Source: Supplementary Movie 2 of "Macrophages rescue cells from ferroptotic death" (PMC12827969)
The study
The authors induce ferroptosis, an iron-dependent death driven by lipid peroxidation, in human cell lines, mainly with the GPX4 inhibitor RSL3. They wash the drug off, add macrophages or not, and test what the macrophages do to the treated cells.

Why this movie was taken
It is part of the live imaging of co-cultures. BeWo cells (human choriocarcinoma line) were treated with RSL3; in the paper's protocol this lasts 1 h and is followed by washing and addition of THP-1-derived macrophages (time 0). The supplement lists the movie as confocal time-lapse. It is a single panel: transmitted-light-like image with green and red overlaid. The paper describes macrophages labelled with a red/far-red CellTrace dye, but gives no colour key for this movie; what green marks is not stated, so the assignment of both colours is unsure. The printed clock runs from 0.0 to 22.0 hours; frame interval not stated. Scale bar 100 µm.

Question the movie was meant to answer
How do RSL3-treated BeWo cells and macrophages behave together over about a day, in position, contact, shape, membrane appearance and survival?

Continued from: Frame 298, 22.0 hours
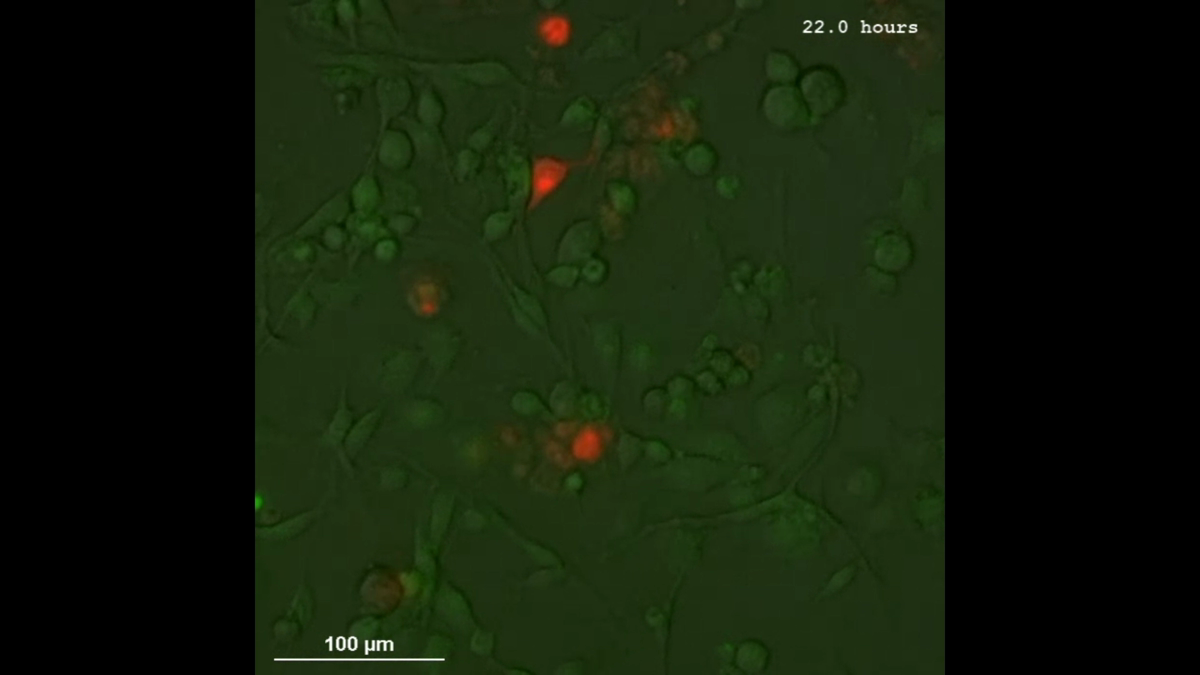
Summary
RSL3 blocks GPX4, so peroxidised lipids can accumulate in BeWo membranes until they fail, even after washout. Macrophages can meanwhile crawl over injured cells, bind them and engulf them. Over 22 hours the two labelled populations diverged. The numerous small macrophages began in grape-like clusters, then loosened, polarised and spread. Many BeWo cells retracted and became vesicular by 2.7–5.7 hours. Several rounded up and then collapsed abruptly: one after 4 hours, following a single clear balloon; two neighbours by 11.0 and 12.0 hours, after swelling from 20–23 to about 24–27 µm; and a pale cell by 14.7 hours. This resembles osmotic rupture in ferroptosis, although no dye confirms it. The central knot broke apart from 7.7 hours, but its bright core became an angular, process-bearing BeWo cell by 17.7 hours, so injury was not uniform. Vesicular remains persisted to 22.0 hours, and suspected uptake never resolved into clear engulfment.

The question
The movie answers it partly. The paper's confocal movie of RSL3-treated BeWo alone carries only the label of the large cells here, which identifies them as BeWo and the small crawling cells as macrophages. Macrophages gather against injured BeWo (5.7, 11.7 hours), but some contacts later separate. BeWo become blebbed or vesicular (0.0 versus 5.7 hours), faintly labelled spheres collapse (between 10.7 and 12.0 hours), and one BeWo cell re-spreads (17.7–22.0 hours). Mixed label occurs; stacking explains some of it, but one macrophage moves off the lower mass with BeWo-labelled granules over it (14.7 hours). In the field without macrophages, every BeWo cell had collapsed by about 5 hours and none re-spread. That hints at slower death or protection here, but it is one unmatched field, and in the IncuCyte movie of RSL3 alone some BeWo stay spread past 9 hours. Without a death dye and counted, matched cultures, rescue or killing cannot be judged.

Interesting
First, the bright BeWo cell changes from a blurred mass (11.7 hours) to an adherent cell with processes (17.7 hours). ESCRT-III membrane repair delays ferroptotic death in other cells (PMC8167089), so it may have repaired its membrane, or have been little injured. The re-spreading is fairly certain, recovery is not. Lipid-peroxidation and membrane-integrity dyes, with and without macrophages, would test this.

Second, two neighbouring BeWo cells swell and burst about an hour apart. Ferroptosis can spread as a wave at about 5.5 µm per minute in other human cells (PMC11639682), which would cross the 27 µm between them in about five minutes. The long gap therefore fits chance or unequal resistance better than a simple wave; confidence is low. Mapping many death times, with and without ferrostatin-1 added after washout, would test for spread.

Third, the remnant of the cell that burst at 4.7 hours lies almost still for about ten hours, is then carried about 36 µm against macrophages (16.0–17.3 hours), and is still visible at 22.0 hours. Persistence is clear, its cause is not. Macrophages can take up ferroptotic cells, often as fragments (PMC6368547), though uptake in early ferroptosis is poor (PMC9237053). Three-dimensional imaging with a pH-sensitive uptake label, compared with apoptotic BeWo, would separate slow recognition from piecemeal removal.

